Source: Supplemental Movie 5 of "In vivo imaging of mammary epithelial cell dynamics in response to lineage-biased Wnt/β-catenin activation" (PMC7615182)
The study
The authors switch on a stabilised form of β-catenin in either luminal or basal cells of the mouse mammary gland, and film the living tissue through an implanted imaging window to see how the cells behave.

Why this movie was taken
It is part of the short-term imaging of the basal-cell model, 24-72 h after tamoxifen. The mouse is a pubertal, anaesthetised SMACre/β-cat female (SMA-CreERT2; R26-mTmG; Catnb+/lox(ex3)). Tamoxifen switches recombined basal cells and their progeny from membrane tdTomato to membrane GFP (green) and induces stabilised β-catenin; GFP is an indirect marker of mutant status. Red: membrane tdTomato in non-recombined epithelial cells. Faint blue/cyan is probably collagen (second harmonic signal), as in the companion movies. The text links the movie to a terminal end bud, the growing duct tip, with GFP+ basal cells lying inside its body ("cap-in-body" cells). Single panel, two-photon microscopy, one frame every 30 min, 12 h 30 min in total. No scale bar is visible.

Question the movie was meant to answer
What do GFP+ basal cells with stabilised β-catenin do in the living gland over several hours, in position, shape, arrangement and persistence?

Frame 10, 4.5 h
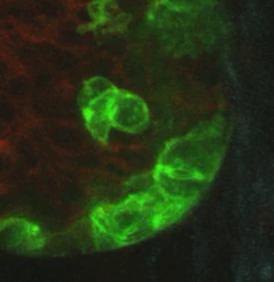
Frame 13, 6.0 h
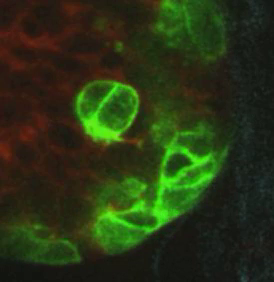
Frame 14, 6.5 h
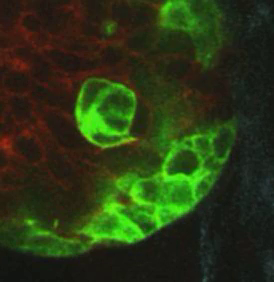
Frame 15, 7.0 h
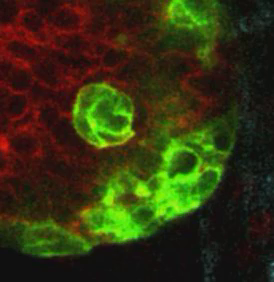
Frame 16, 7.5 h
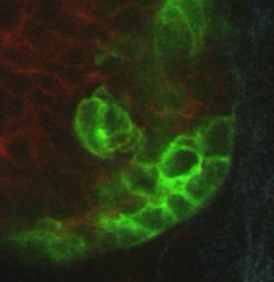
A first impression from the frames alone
A dark pocket seems to open from a cap-cell contact, round up, then close over about 6 h. Seen: at 4.5 h two membranes enclose a thin lens at a border between cap cells. A dark slit lies there at 5.0 h, a sharp-cornered triangle at 5.5-6.0 h, a rounded space at 6.5-7.5 h, a narrowing almond at 8.0-9.0 h, and a small ring holding a GFP+ body at 10.0 h that is gone at 10.5 h. A second dark lens is present lower in the group at about 5.0-6.0 h. Inference: an origin at a contact, angular corners and then rounding suit a fluid-filled gap or microlumen that inflates and collapses better than a static vacuole. Known from other work: epithelial contacts can open under pressure or tension and reseal. An unlabelled cell tapered at both ends and passing through the plane would give the same sequence.

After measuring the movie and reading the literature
A dark space among duct-tip cells, probably a cell
In one movie of a growing mouse mammary duct tip, one dark cell-sized compartment stays for about five hours among the outer green cells while its outline changes, but the movie cannot show whether it is a fluid gap, and it is more likely a cell seen in changing cross-section.

The decisive tests, z-planes and a marker for nuclei, fluid or death, are not in this movie, so what fills the dark space cannot be settled. What follows concerns one compartment in one movie.

The pubertal mammary end bud has an outer cap layer around a mass of body cells. Recombined cap cells carry green membranes, an indirect marker of stabilised beta-catenin. The first reader saw a dark pocket open at a contact between such cells, round up and close.

A dark compartment is there at the curve of the bud in 11 of 26 frames, from 5.0 to 10.0 h, with an interior much darker than its walls. Its section changes from slit to triangle, round space, almond and small ring. It is the longest of 162 automatic tracks, and saturation or in-plane drift does not explain it.

The opening is less secure. The 4.5 h lens is not dark, and its link to the slit rests on position. The steps from slit to round space are the worst matched (0.39, 0.58, 0.52, against 0.59-0.87 later), and area falls before it rises. Its threefold change in area is exceeded by three of the five other long tracks. What looks like inflation may be different sections of moving cells.

Its size is within the range of other green-ringed compartments. It is the darkest of them in 6 of 9 frames, which favours a gap, but others reach the same darkness. A red unlabelled cell is not indicated: a reddish enclosed compartment nearby is detected by its residual red and the pocket is not, though thin red membrane beside bright green could be missed. The late ring with something green inside would also fit a shrinking or engulfed cell.

The authors show the compartment in Fig. 2F and their mask outlines it as one GFP+ object, though a watershed mask cannot tell a cell from a gap. Their fixed mutant tissue shows nuclei inside green-ringed basal outlines. The text speaks of cell re-arrangement, and end-bud cells are known to be highly motile. Lens-shaped pockets opening at contacts are known from vesicles under osmotic stress, faster and in no tissue.

By judgement: a cell in changing section about 60%, a fluid gap about 20%, a vacuole or dividing/dying/engulfed cell about 15%, artefact under 5%. None of the five other movies can test repetition. The recorded 2 um z-stack would be the direct test: a gap should close above and below between cells, while a cell should show its own membrane.

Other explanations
1. Fluid-filled gap or microlumen that opens and closes (about 20%). For: usually darkest interior, slit then triangle then round, bright continuous wall. Against: origin not linked, area not monotonic, cell-sized, other compartments as dark, size change not unusual, interior G (35-65) above body tissue (median about 27-34), which wall blur could explain. Untested: fluid content, apical or junction markers.
2. Non-recombined tdTomato+ cell enclosed by GFP+ cells (about 15%, part of the 60%). Test: red left after regressing out green. A reddish enclosed compartment near (123,200), probably a tdTomato+ cell, gives core residual about +3, +13, +17, +17, +8 in frames 12-16; the pocket gives -9, -12, -8, -15, -8. The pocket's rim ranks first only in frames 18-19, where it borders red body cells. No positive sign; thin red membrane beside bright green is not excluded.
3. Vacuole, or swollen, dividing, dying or engulfed cell (about 15%). For: rounding at 14-16, inner indentation at 17, shrinking ring with a body at 20-21. Against: no division into two, no debris seen; no nuclear or death marker.
4. Pure display or compression artefact (under 5%). Against: 11 consecutive frames, almost no saturation, estimated in-plane shift about 1 px or less in these frames.

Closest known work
Nearest: PMC7615182 (opened): same movie; shows the compartment at 7 and 10 h, outlined as a GFP+ object, and reports cell rearrangement. Left as new: only the time course of one compartment, with unknown content.
PMC8217050 (opened, passages): membrane-labelled end-bud time-lapse in single z-planes; cells are highly motile; supports the ordinary reading; no cap-layer pocket in the passages read.
PMC5488158 (opened, passages): end-bud review; inner body cells loosely joined, most apoptotic cells of cap origin, lumen formation not settled; no transient cap-layer pocket in the passages read.
PMC10656516 (opened, passages): lens-shaped pockets open at vesicle contacts under osmotic stress and heal or become buds in minutes to tens of minutes; same geometry as the first reader's idea, but vesicles, and faster.
PMC8445475 (abstract only): theory of microlumen coarsening in embryos.

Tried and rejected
Threshold segmentation of the 4.5 h lens leaked over most of the frame, so no origin area is given. Red residual in a ring against random placements gave no consistent excess; the compartment-wise version did pick out a reddish enclosed compartment. Local correlation did not separate the pocket from other regions after frame 14. Size change did not separate it from the other long tracks (areas). Searches on cap-layer lumina, hydraulic gaps and basal beta-catenin cavities gave no match.

